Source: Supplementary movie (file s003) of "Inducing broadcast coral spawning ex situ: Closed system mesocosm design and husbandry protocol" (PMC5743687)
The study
The authors keep Acropora colonies from Singapore and the Great Barrier Reef (GBR) in closed aquariums at the Horniman Museum, London. A microprocessor reproduces the seasonal temperature, day length, light intensity and moon cycle of each home reef. They monitor egg development and spawning.

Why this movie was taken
It appears to be an edited record with title cards. The opening card refers to spawning on 2 December 2015, six nights after full moon. That date matches the GBR aquarium (A. millepora, A. tenuis, A. microclados), soon after the colonies arrived; which species and later dates appear is unsure. Colonies are wild type and no fluorescent marker is described. During observations pumps were off, floating collecting rings sat above gravid colonies, and polyps were checked with red torches for egg/sperm bundles. The last frame is the museum logo. Playback speed and scale are not given.

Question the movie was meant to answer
What do the coral colonies and their polyps do around the spawning period in the aquarium, and what, if anything, comes out of them?

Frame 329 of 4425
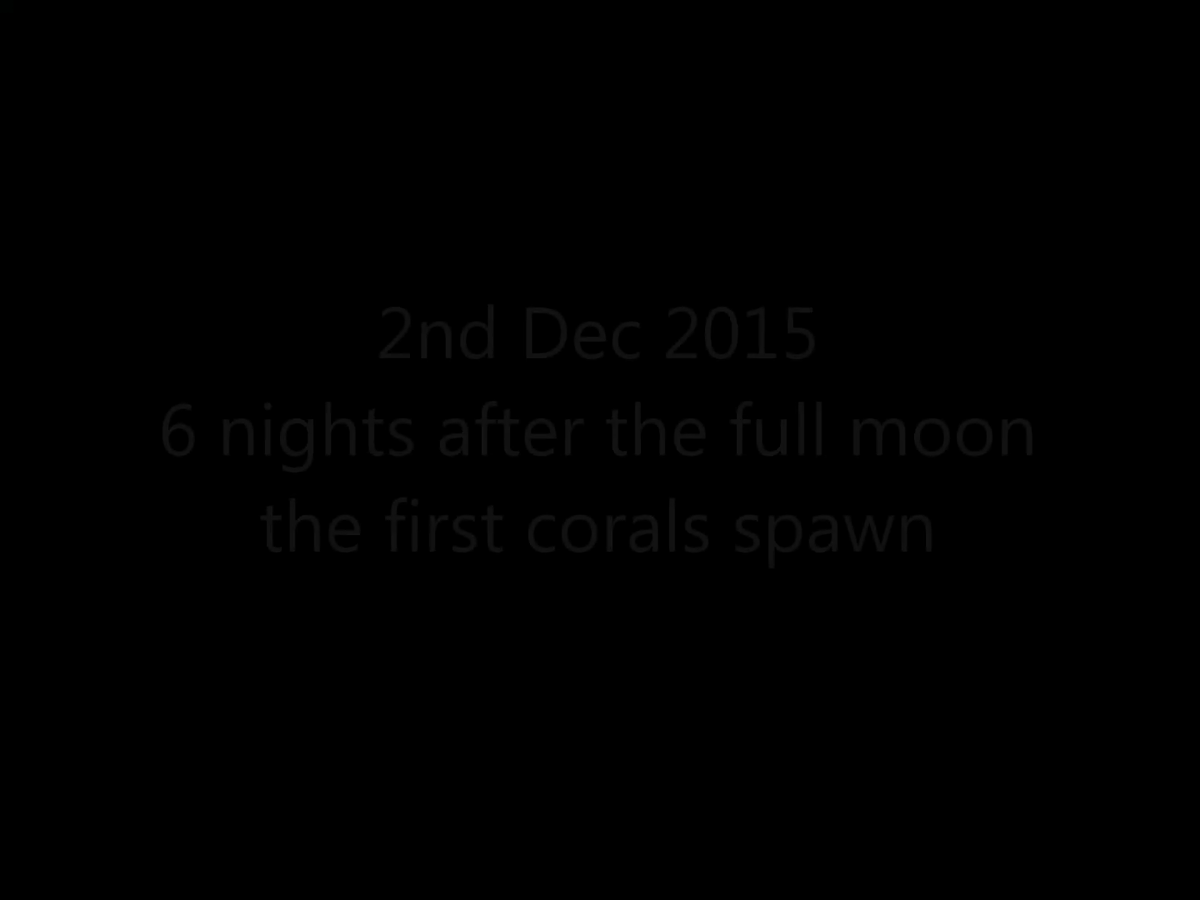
The system is the reef-building coral Acropora, a colony of small, tissue-connected polyps on a shared skeleton, kept here in a closed aquarium. Acropora polyps are hermaphrodites: eggs and sperm ripen over months on the mesenteries, the folds inside the gut cavity. On spawning night, each fertile polyp packs them into a bundle, holds it beneath the mouth ("setting"), then releases it. Lipid-rich eggs float the bundle upward, where it breaks apart and lets gametes from different colonies mix. Work on reefs suggests that seasonal temperature and light set the month, moonlight the night, and darkness after sunset the hour; light-sensitive cryptochromes probably help read the moon.

The film names its population and its test before any coral appears. A map marks Cairns, on the Great Barrier Reef (GBR), for a 2015 pilot study with two goals: keep corals in London spawning in step with that reef, and develop in vitro fertilisation. Because these colonies had only recently arrived, their eggs probably began growing on the reef, so this spawning would test the final ripening and timing more than a whole aquarium-run cycle.

The next card places the first spawning on 2 December 2015, six nights after full moon, a timing that fits Acropora on the GBR. Setting and bundle release remain to be seen.

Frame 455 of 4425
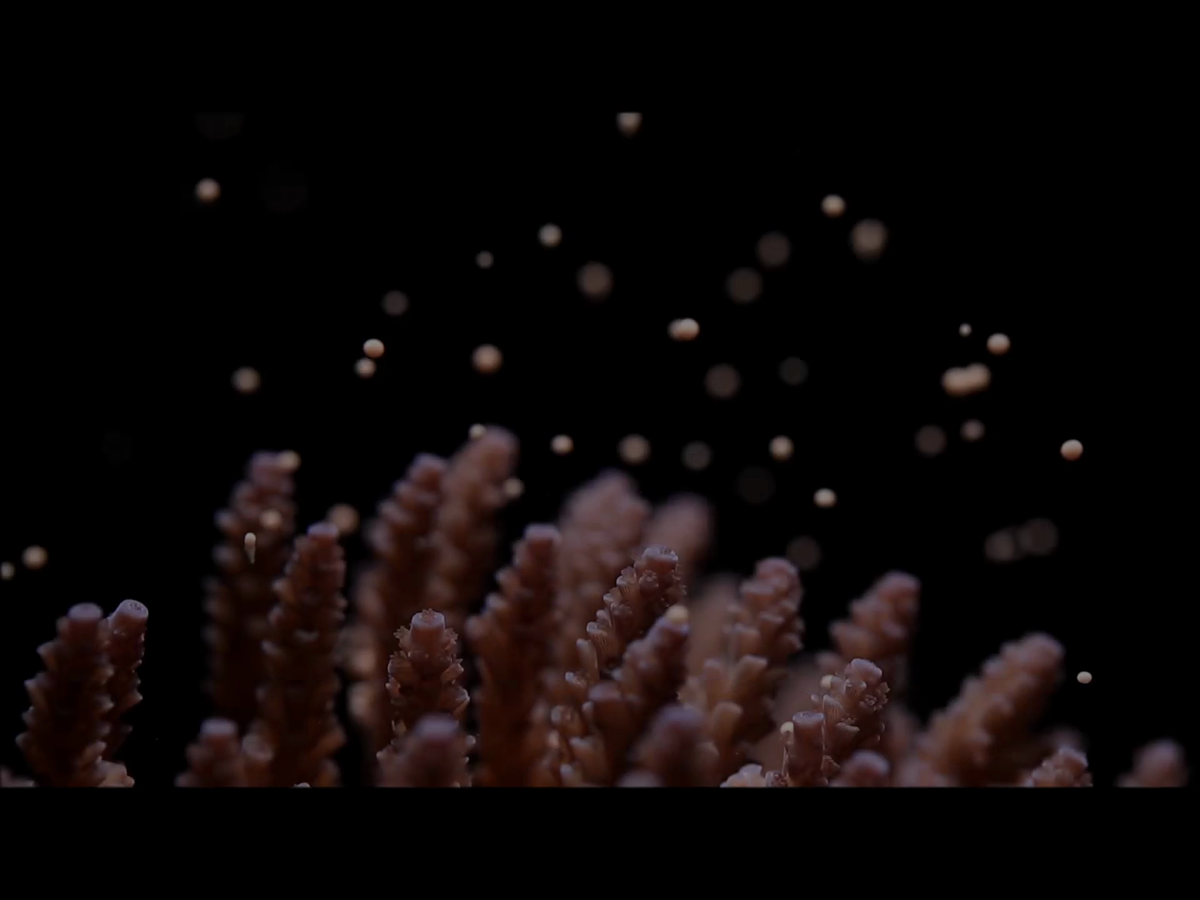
The Acropora colony is now spawning: several dozen pale, rounded bodies hang in dark water above its branches, and their form fits intact egg-sperm bundles. A bundle takes only a short time to rise out of such a view, so this many at once means many polyps are letting go almost together, probably because one shared timing signal reaches polyps already primed and setting. A few bundles still lie against the branch sides and near the tips, but this single view cannot show whether they are leaving those polyps or drifting past.

The radial polyps along the branch sides are the likely source; in other Acropora, the axial polyp at each growing tip is usually sterile. The bundles' spread above the colony fits buoyancy from egg lipids, though their rise is not yet seen. Their rounded outlines suggest most have not broken apart, which normally happens near the surface, where gametes from different colonies can meet. Fertilization is not shown.

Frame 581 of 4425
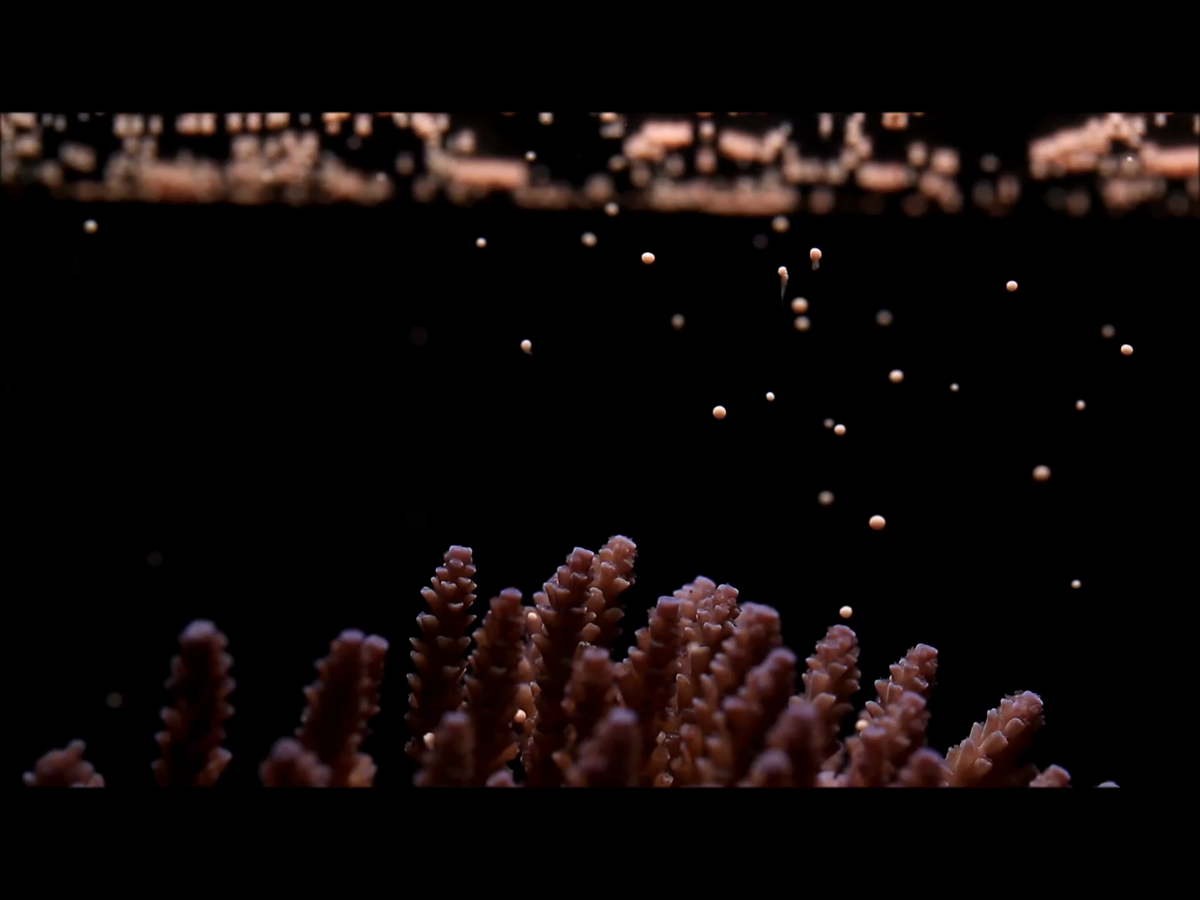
The polyps' hold on their bundles is now visible, as well as the bundles' buoyancy. Low on the first colony, one bundle stays seated on what looks like a corallite rim beside a branch tip for the whole first view, which suggests it is still held at the mouth. On a neighbouring branch, another appears to lift off from beside a corallite and float clear, although a bundle passing close behind would look much the same.

Free bundles, here and in the wider view that follows, climb almost straight up, as expected for lipid-rich eggs carrying denser sperm through still water with pumps off. Some trail a fine thread and climb at only about a third of the speed of the faster ones. The thread is possibly mucus from the polyp that adds drag, though bundle size or egg content could also matter.

At the surface, hundreds of rounded bodies have gathered into patches, more than are now rising, so release was probably well under way before this view. Reflection at the water's underside may inflate that count. Gathering there turns a large volume into a thin layer, where sperm and eggs from different colonies can meet at high density. Bundles now rise mainly over one side of the colony, so release is not perfectly simultaneous.

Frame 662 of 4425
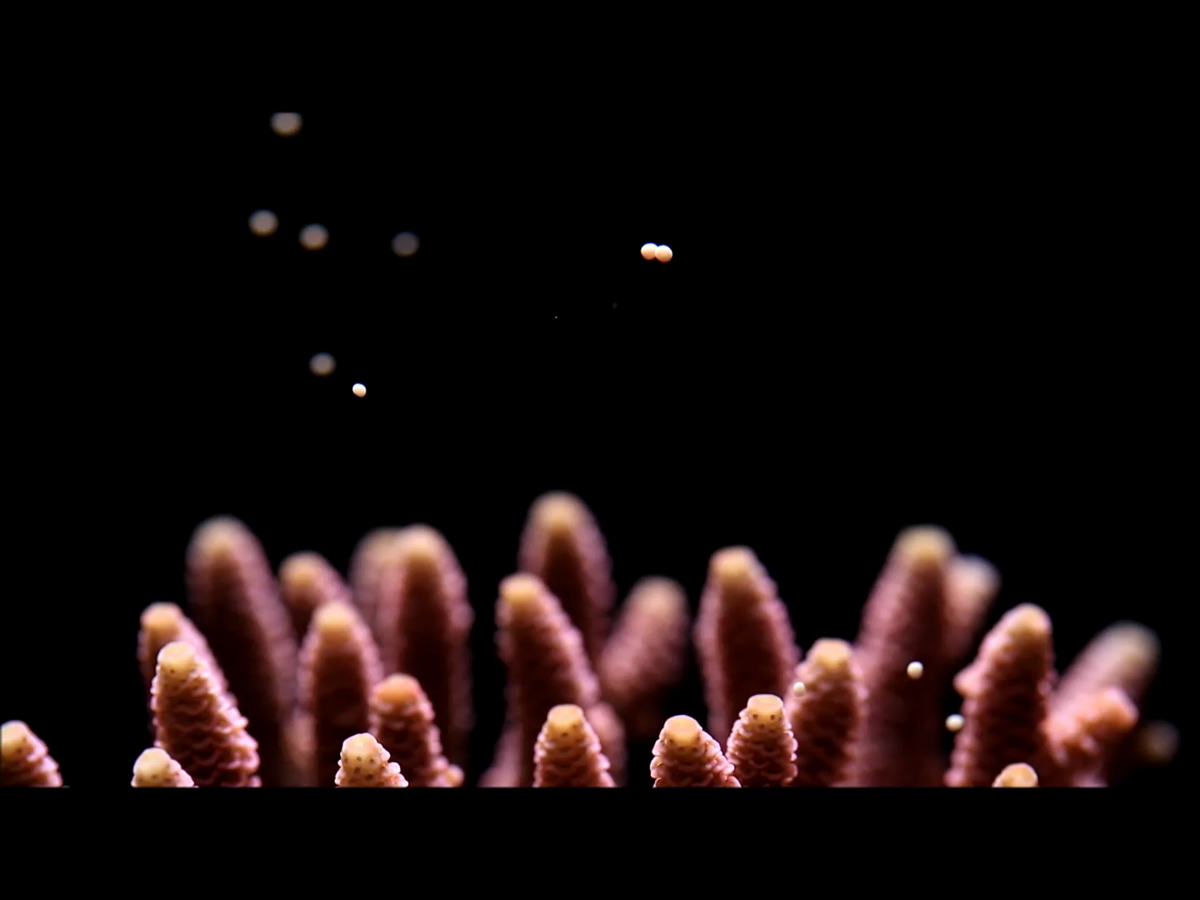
Most bundles at the surface are still intact, so mixing of eggs and sperm has probably not fully begun. They float as smooth, rounded bodies just beneath the water's underside. Many have a mirrored twin above them, which confirms that reflection inflated the earlier count. Their sizes vary, probably because polyps pack different numbers of eggs, though some small ones could be loose eggs. Below, two bundles climb slowly while a smaller body barely rises, possibly because it carries less lipid.

The film then cuts to another colony that is also releasing. Bundles float above it, two of them touching, and a few more lie beside its branches. Its stout, pale-tipped branches carry overlapping, scale-like radial corallites, unlike the flared, sharp-lipped cups of the first colony, so it may be a different species. It is probably A. millepora; the first could be A. tenuis or A. microclados, which this view cannot separate. Species that spawn at different hours hybridize less, but the edit hides the interval here.

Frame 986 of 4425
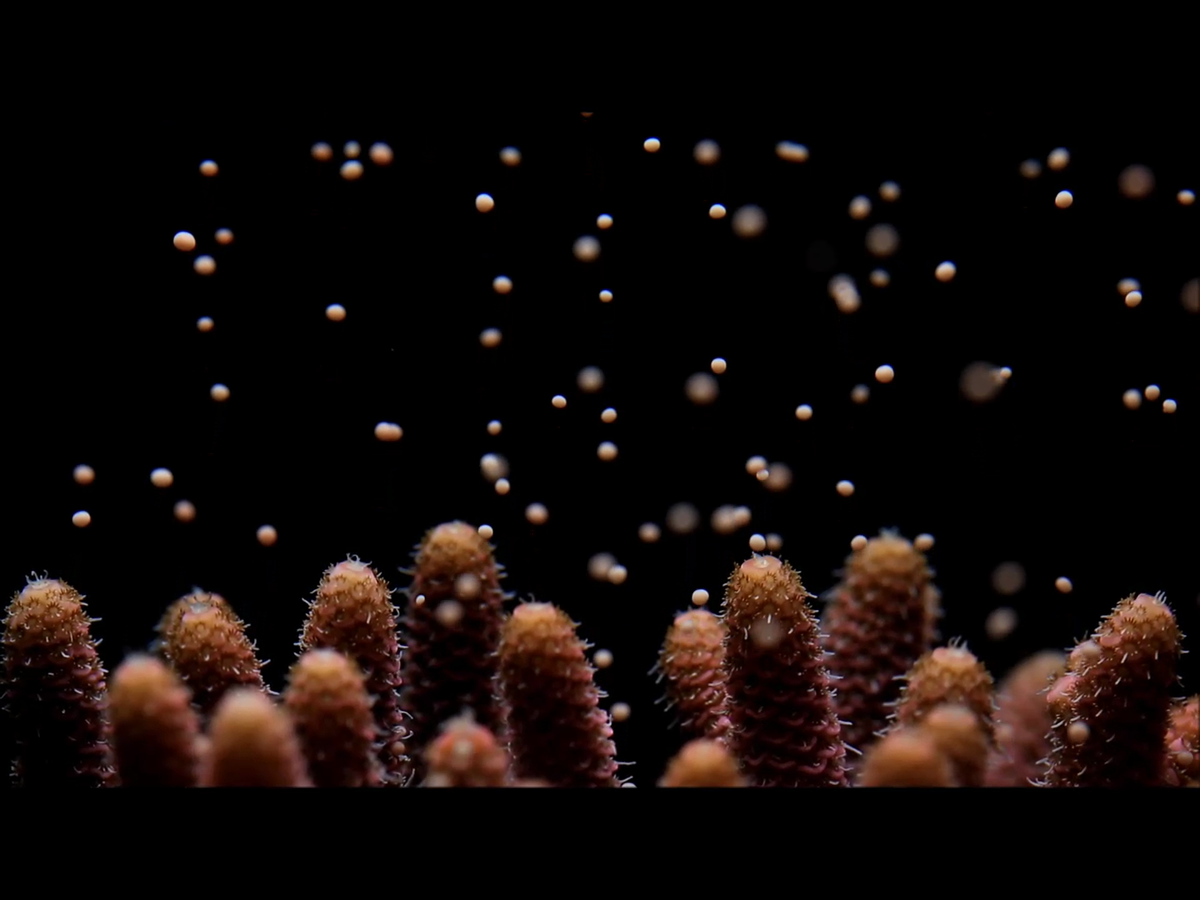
Different colonies are at different points in release, and the film cuts between them, so the rising number of bundles is not one colony accelerating. In the stout-branched colony, release is sparse: three bundles lying along its branches all climb, two of them clearing the tips.

The next colony, with projecting, flared corallites, shows that forming a bundle, letting it go and floating away are separate steps. One bundle sits on the end of a polyp, above its tentacles, and barely shifts for most of the view, so it is probably held at the mouth, late in setting. Several others near one tip and a short chain beside another branch scarcely move while free bundles rise past many times faster. These have left the corallites, so mucus threads probably tether them, although no thread is resolved.

The last colony, with scale-like corallites again, is releasing most heavily: dozens of intact bundles rise over nearly all its branches, suggesting many polyps let go within a short window. Here, as in the flared colony, polyps extend fine tentacles, usual at night in Acropora, so spawning does not require colony-wide retraction. Whether the extended polyps of this last colony are releasing, or are sterile or already spent, cannot be told.

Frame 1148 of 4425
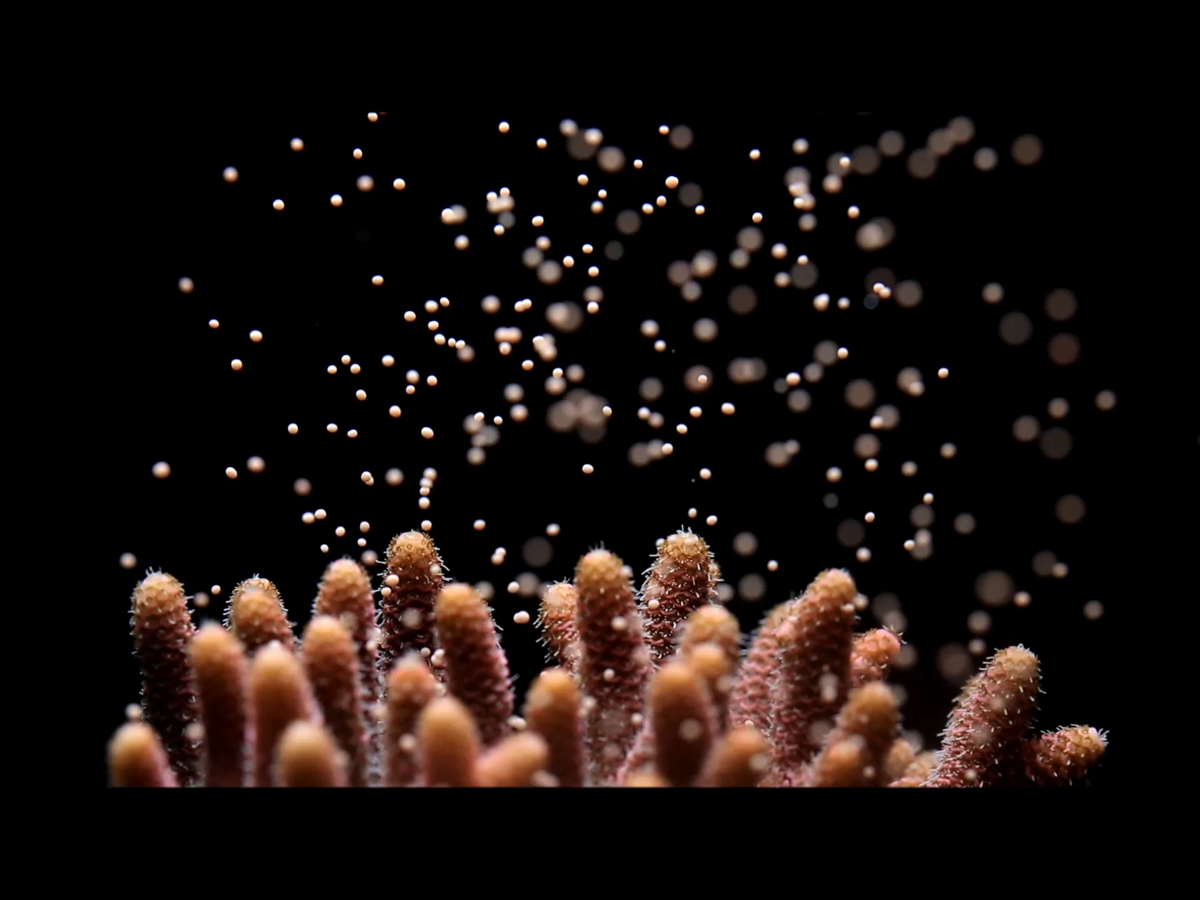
The colony is now releasing many bundles at once, and the closer view suggests that many start low on the branches. Among the branches, a loose group of bundles climbs from below, passes in front of one branch and clears its tip, and fewer follow behind. Release here therefore seems to come in a local burst, while neighbouring branches contribute little.

That branch's upper corallites look like dark, open cups with no bundle held in them. Their polyps may be withdrawn, already spent or immature. In other Acropora, young polyps near growing tips are usually sterile and older ones below are fertile, which would fit this pattern.

The film then returns to what looks like the earlier heavily releasing colony, with well over a hundred bundles above it. The wider framing explains much of the increase. The bundles still look intact, so most sperm probably remain packaged during the climb. Since Acropora rarely self-fertilizes, their useful partners must come from other colonies.

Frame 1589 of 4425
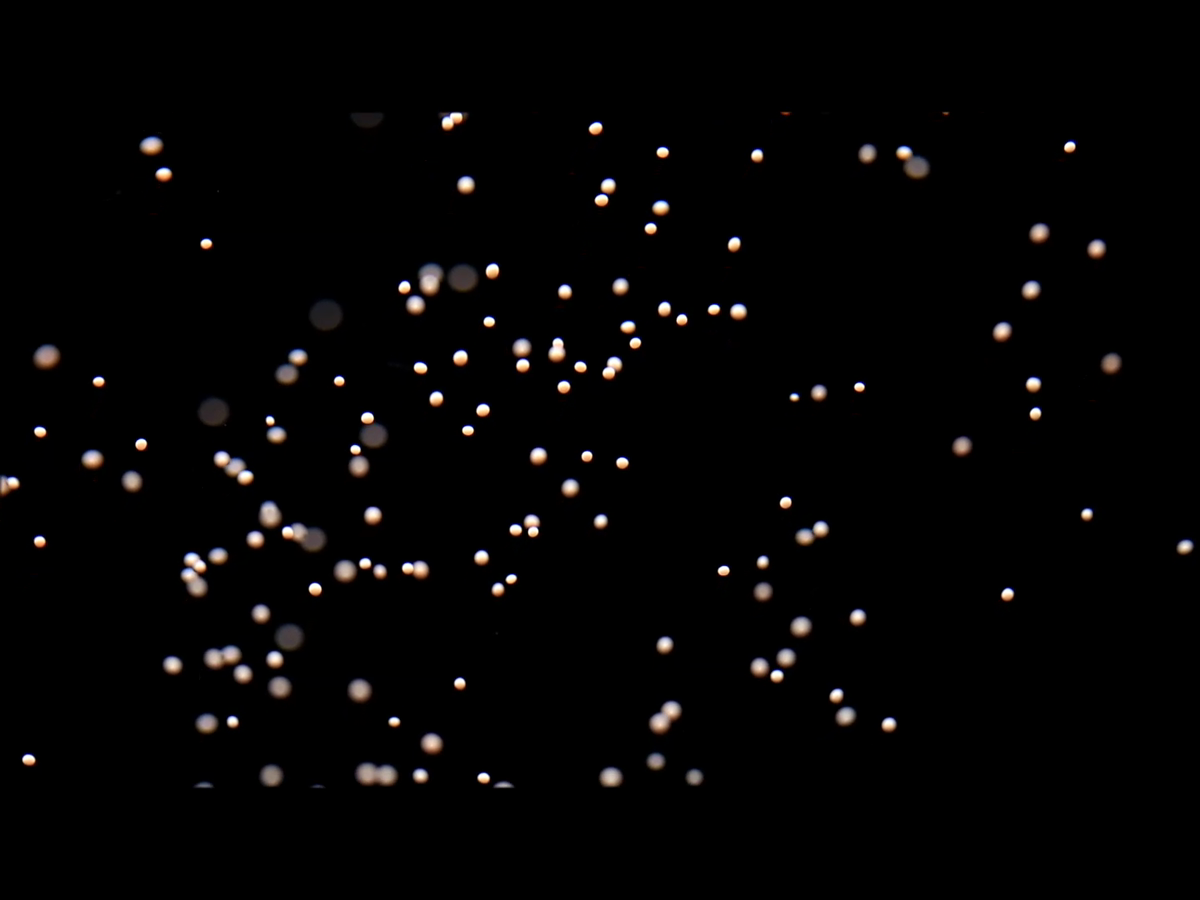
Two neighbouring colonies are now releasing together, the first direct evidence here of synchrony between colonies rather than just among one colony's polyps. Hundreds of bundles rise above each, and more keep appearing among the branches, so polyps are resupplying both streams. Each colony probably responded separately to the same dusk and moonlight cues; chemical signals in the shared water might tighten the timing, but the film cannot separate these.

A third colony at the edge, with pigmented tips and projecting corallites, has no stream above the part in view. It is probably another species, so sharing water with heavy spawners did not visibly set it off at this moment; it may spawn at another hour, or be spent or unripe.

The two streams stay largely apart as they climb, with a nearly clear gap between them, as expected with pumps off. Mixing must therefore wait mostly for the surface. Both sources have similar stout branches, so they may be the same species and compatible partners, though their genotypes are unknown.

The film then dissolves to open water, where bundles still appear compact and rounded, supporting the view that eggs and sperm travel up packaged. Their lower number reflects the closer view, not a decline in spawning.

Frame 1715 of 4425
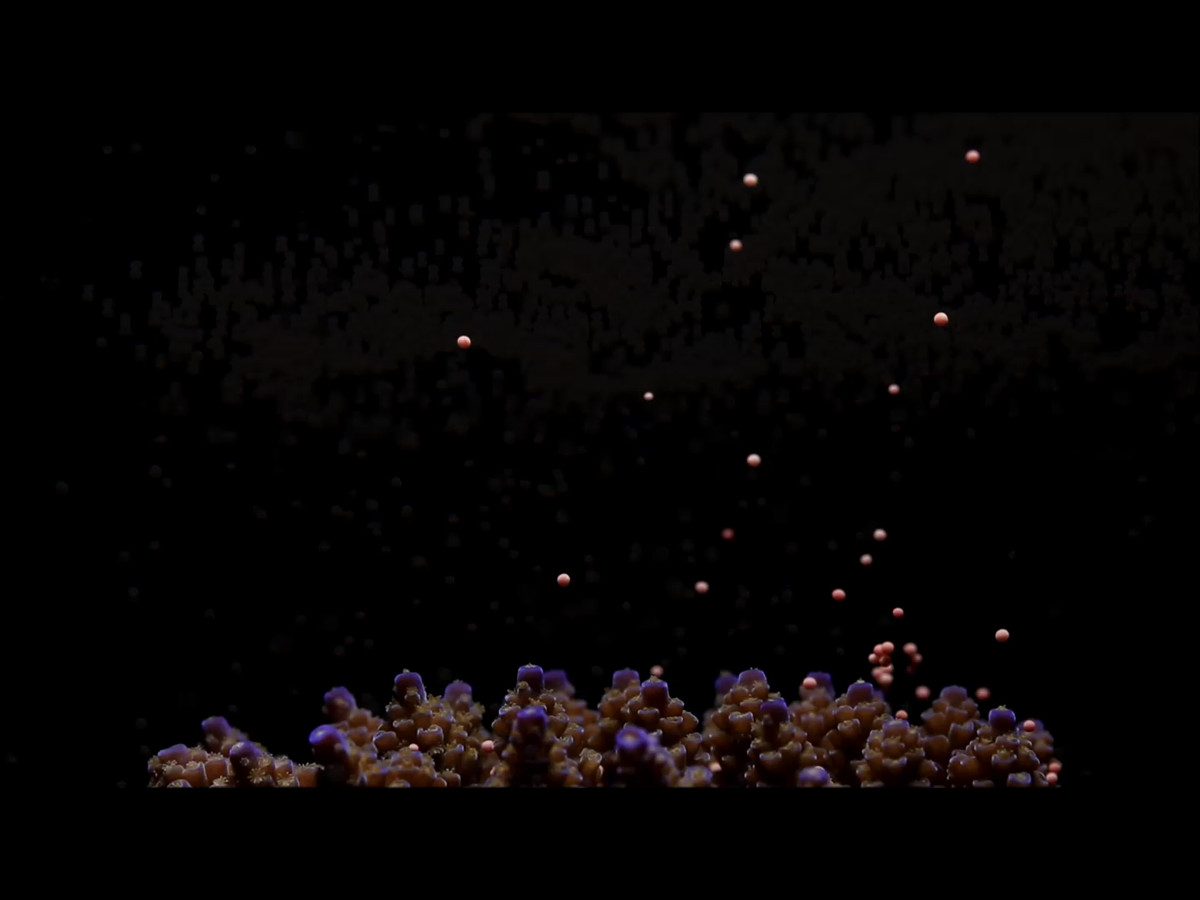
Release has now delivered a huge number of bundles to the surface, where they collect in a crowded raft. The raft, far larger than the earlier patches, barely shifts while stragglers rise beneath it. Its mirrored underside again exaggerates the count. Most bundles still look rounded and about as large as those climbing, so gathering clearly comes before break-up. Surface tension probably helps draw them together. Once they open, this crowding should limit sperm dilution, provided bundles from different colonies have mixed. The rising column thins somewhat, perhaps because release is past its peak, but the source colony is out of view.

The film then dissolves to another colony, with strongly pigmented branch tips, where release is sparse and uneven. A tight cluster of roughly a dozen bundles sits just above one group of branches, suggesting that neighbouring polyps let go almost together, or that mucus holds the bundles. Other bundles remain among the branches. Its lower number reflects a different colony, not a decline.

